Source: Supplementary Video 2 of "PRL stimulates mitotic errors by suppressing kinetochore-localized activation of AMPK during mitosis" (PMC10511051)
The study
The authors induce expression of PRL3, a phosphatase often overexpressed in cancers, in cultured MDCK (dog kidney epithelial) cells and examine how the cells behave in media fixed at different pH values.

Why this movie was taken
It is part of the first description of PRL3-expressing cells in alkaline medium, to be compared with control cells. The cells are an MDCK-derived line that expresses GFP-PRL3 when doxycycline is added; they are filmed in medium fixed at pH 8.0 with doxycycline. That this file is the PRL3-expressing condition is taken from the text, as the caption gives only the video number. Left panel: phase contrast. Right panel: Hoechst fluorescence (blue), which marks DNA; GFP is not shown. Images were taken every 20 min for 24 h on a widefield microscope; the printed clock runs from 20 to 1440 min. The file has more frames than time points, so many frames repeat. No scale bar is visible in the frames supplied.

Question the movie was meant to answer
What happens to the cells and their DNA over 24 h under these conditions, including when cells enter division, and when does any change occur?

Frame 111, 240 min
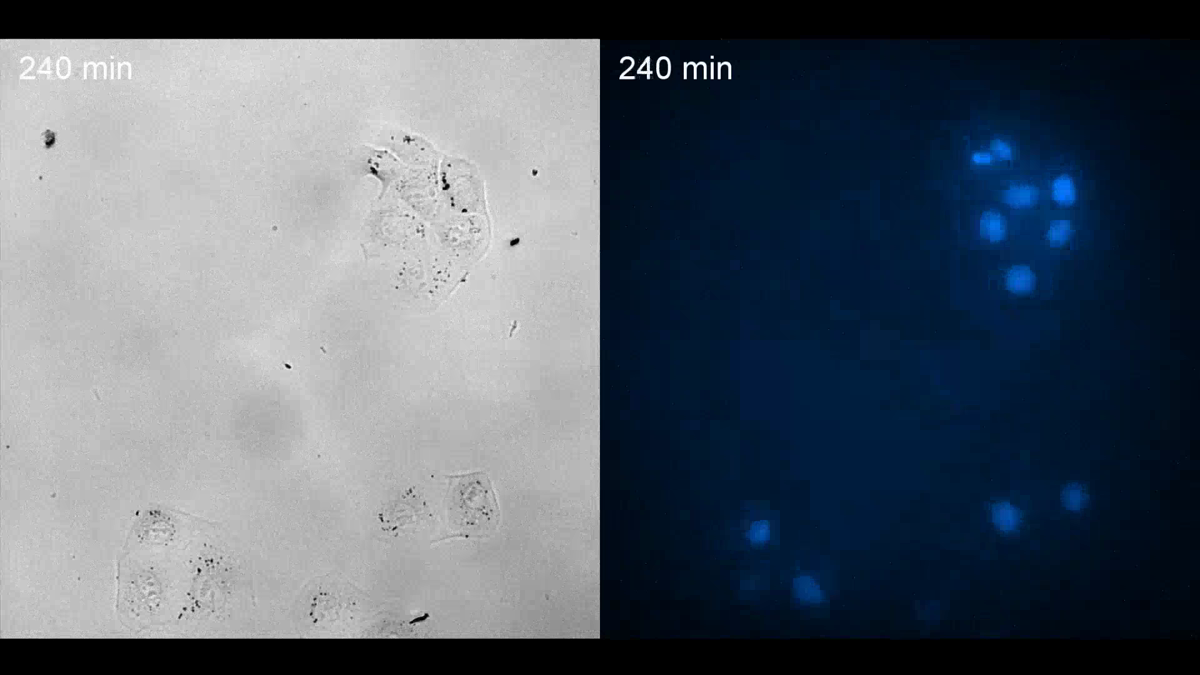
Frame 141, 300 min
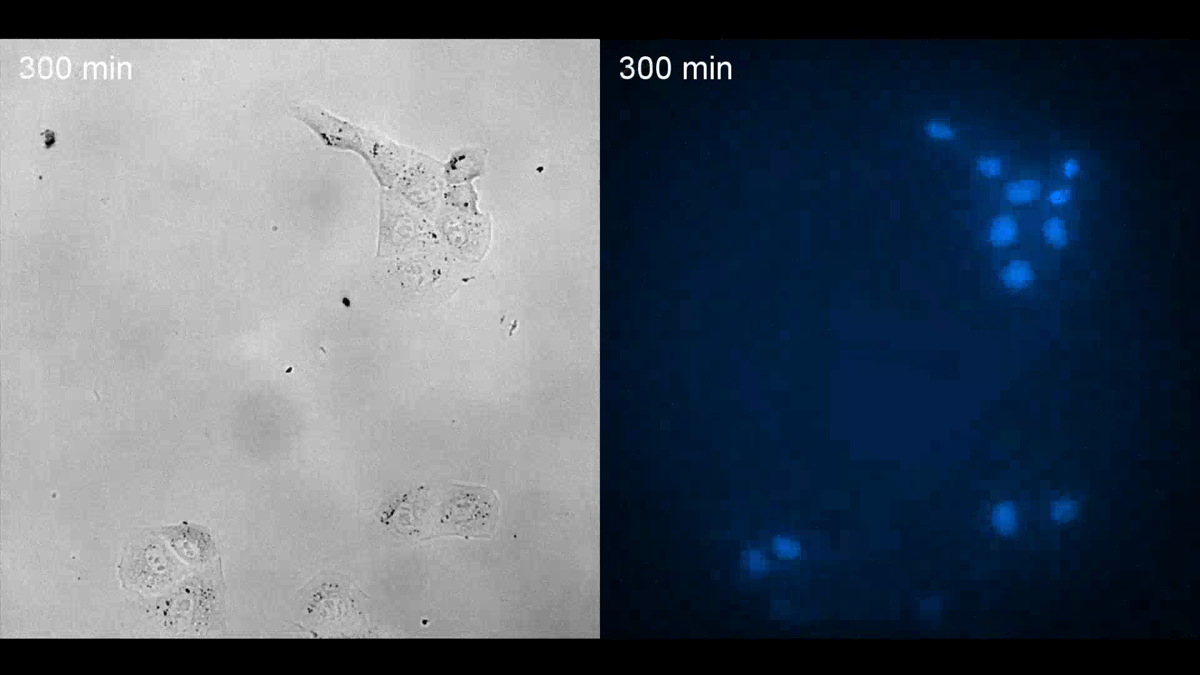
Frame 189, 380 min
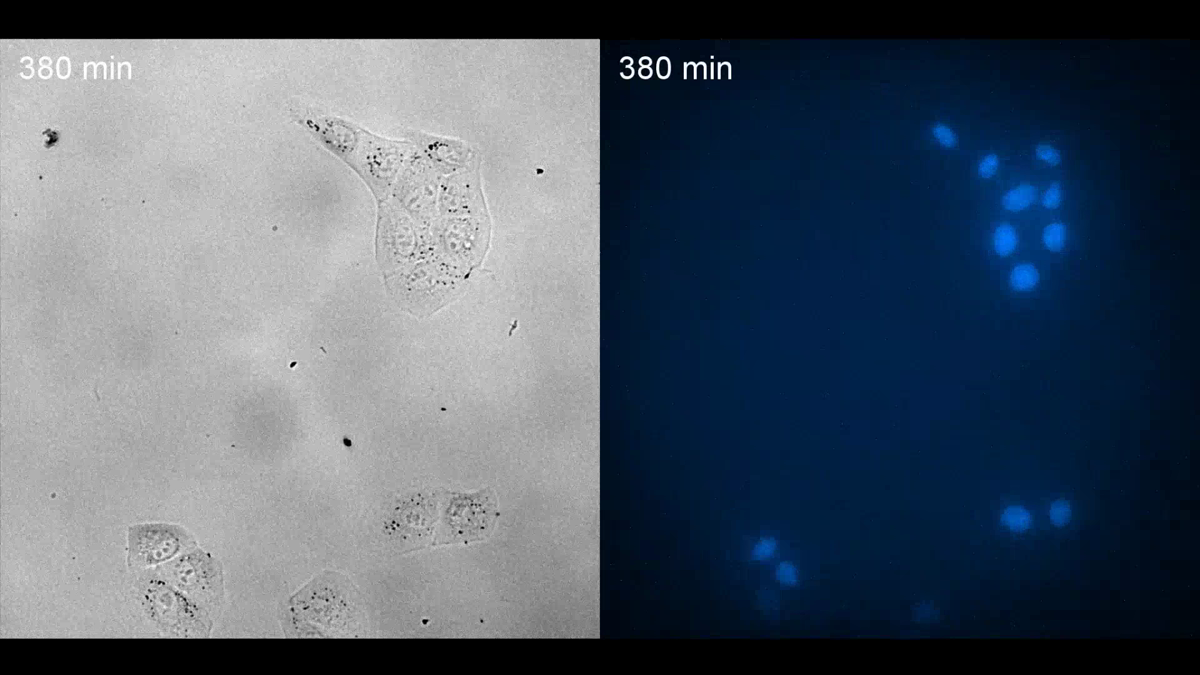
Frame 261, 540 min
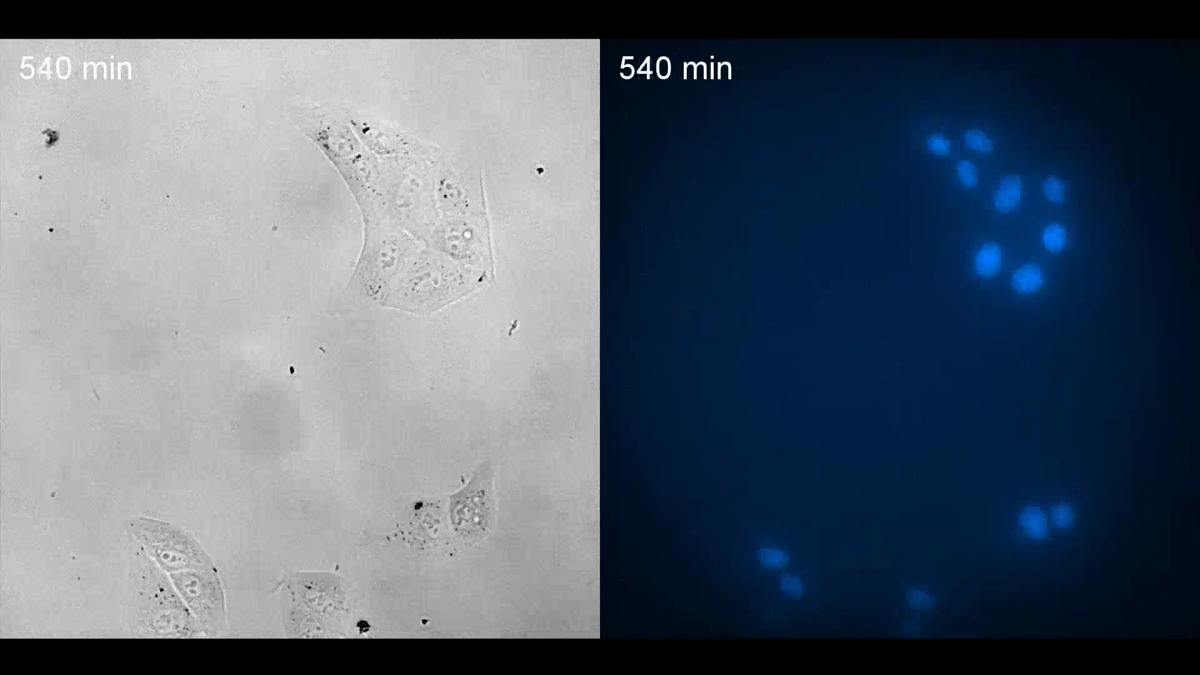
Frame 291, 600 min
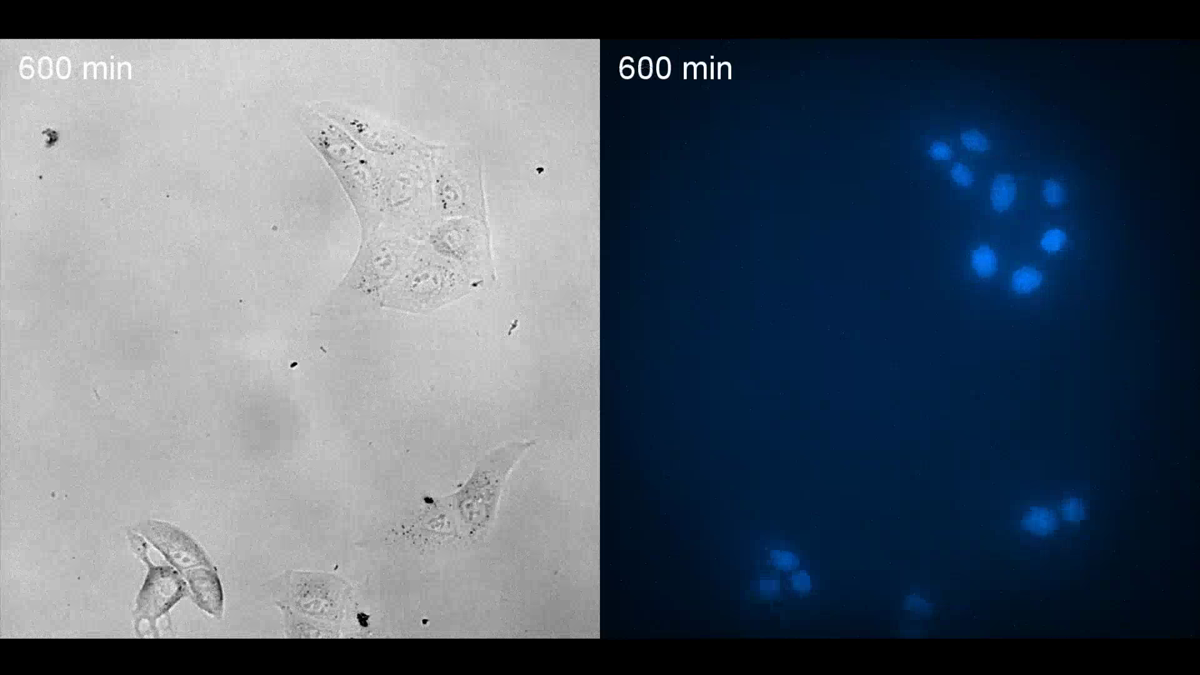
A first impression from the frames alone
Mitosis changes from fast and successful to uniformly failing in the same island. Seen: two early cells separate their DNA within about 40 min of the last flat frame and their daughters re-spread. The three later cells condense and round but hold disordered chromosomes. Two never furrow and one furrows badly, and all three die. Established: a stalled metaphase usually means the spindle checkpoint is unsatisfied, and long arrest can lead to death in mitosis. Inference: cells lose the capacity for accurate mitosis between about 300 and 780 min while entry persists. This fits a slowly accumulating stress (PRL3 protein, pH 8.0, or light). Only five readable mitoses support it.

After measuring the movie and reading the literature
Early divisions succeed, later ones end in death
In one cluster of dog kidney cells making the cancer-linked phosphatase PRL3 in alkaline medium, two of two early divisions were normal, but three of three cells entering division after about 13 hours scattered their chromosomes and died, a late death the source paper already reports.

The first reader saw something real, and the paper already reports its main part. In the upper island, 2 of 2 early mitoses succeed: one cell splits its DNA between 200 and 220 min, another between 260 and 280 min, and their daughters flatten again. Then 3 of 3 later mitoses fail. Two cells round at about 800 and 940 min, stay round for about 180 min with lobed or scattered DNA, never furrow, and bleb. The third rounds at about 1020 min, scatters its DNA, furrows unevenly at 1100 min and breaks up at 1140 min. Five cells in one field are too few for a rate (Fisher p = 0.10). Two other cells die late with DNA too dim to call mitotic.

In the control movie, 8 of 8 scorable mitoses from 740 min on separate their DNA. Four more could not be scored, and one of them stayed round about two hours before respreading, so the control may not be flawless. Repeated frames explain the file length. The display appears rescaled, so I compare shape, not brightness.

The best explanation is the authors': PRL3 expression at pH 8.0 spoils mitosis. They state that mitotic cells died successively after 13 h in this movie, and that 14 of 20 traced cells died against none in controls. Fig. 1A is this island, with two of the three cells arrowed and labels 40 min ahead of the movie clock. The inactive C104S form and pH 6.5 spare the spindle. That PRL3 accumulation sets the delay is inference: PRL3 is not visible, and induction time and alkaline time run together.

Three points trim the reader's interpretation. 'Uniformly failing' holds for three cells; in the paper 6 of 20 did not die. A stalled checkpoint fits two cells but not the third, which furrowed in about 80 min, and BubR1 and Mad2 were lower at kinetochores, though at pH 7.5. The paper saw no G2/M rise at 14 h, only at 24 h, which does not favour widespread early arrest.

Cell-cycle position is also confounded: the late cells spent 13-17 h in the conditions before dividing. Hoechst with light could contribute, but the control makes it an unlikely sole cause if exposures matched, which is not stated.

What is left as new is small: early success inside the same island, implied by 'after 13 h', and a possible split between long arrest (2 of 3) and early disordered furrow (1 of 3). I rate it real, already in the source paper and of low interest.

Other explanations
1. Hoechst plus near-UV damage accumulating (sole cause about 0.08; contributor about 0.2). For: 2 uM Hoechst was used; 57 nM inhibited proliferation in another cell type (PMC11468280); a Hoechst-based dye impairs segregation in a dose-, time- and light-dependent way (PMC10509460). Against: 8/8 scorable late control mitoses separate DNA under the same stated protocol; fixed, unfilmed PRL3 cells have spindle defects. Equal exposure is assumed. PRL3 cells could be more light-sensitive: untested.
2. Cell-cycle position (about 0.1 as the main cause). Early cells were near mitosis at the start; the 3 late cells were founders that spent 13-17 h in the conditions first, possibly including S phase. Not separable from elapsed time here. Against as sole cause: late control mitoses succeed.
3. Alkaline medium alone (about 0.03). Against: control and C104S cells at pH 8.0 have normal spindle angles; controls divide.
4. Interphase apoptosis mistaken for mitosis (about 0.04 for L1-L3). Against: smooth rounding with lobed or ring-like condensed DNA for 80-180 min before blebbing, and a furrow in 1 of 3. No spindle or phospho-histone marker exists, so mitotic identity rests on shape. More plausible for the lower-right cell.

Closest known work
Nearest opened: PMC10511051 (the source). Same cells, same movie, same late mitotic death. Left as new: only that 2 of 2 earlier mitoses in that island succeed, which 'after 13 h' implies. Its reference Funato et al. 2020 (PRL3 cells die at pH 8.0) was not found in open searches and is known through the source only.
Opened by passages: PMC11468280 (Hoechst 33342 toxicity in live imaging, other cells) and PMC10509460 (SiR-DNA plus light impairs segregation; different dye, entangled bridges).
Not opened, abstract openings only: PMC3006339 (death and slippage compete in drug-induced arrest) and PMC7098889 (slippage with falling kinetochore MAD2); similar outcomes, different cause.

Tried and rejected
First DNA-shape tracker for E1 and L2 rejected for drift and clipping, redone in a check. Hoechst intensity over time rejected because the display appears rescaled. Bottom-edge rounded cells cut off by the frame, not scorable. Automated nuclear counts merge neighbours; the control rise (about 15-17 to 31 objects) is qualitative only. Hoechst at the control's right edge is too dim to score that cell. Searches for a separate report of PRL3 and mitotic death returned only the source.

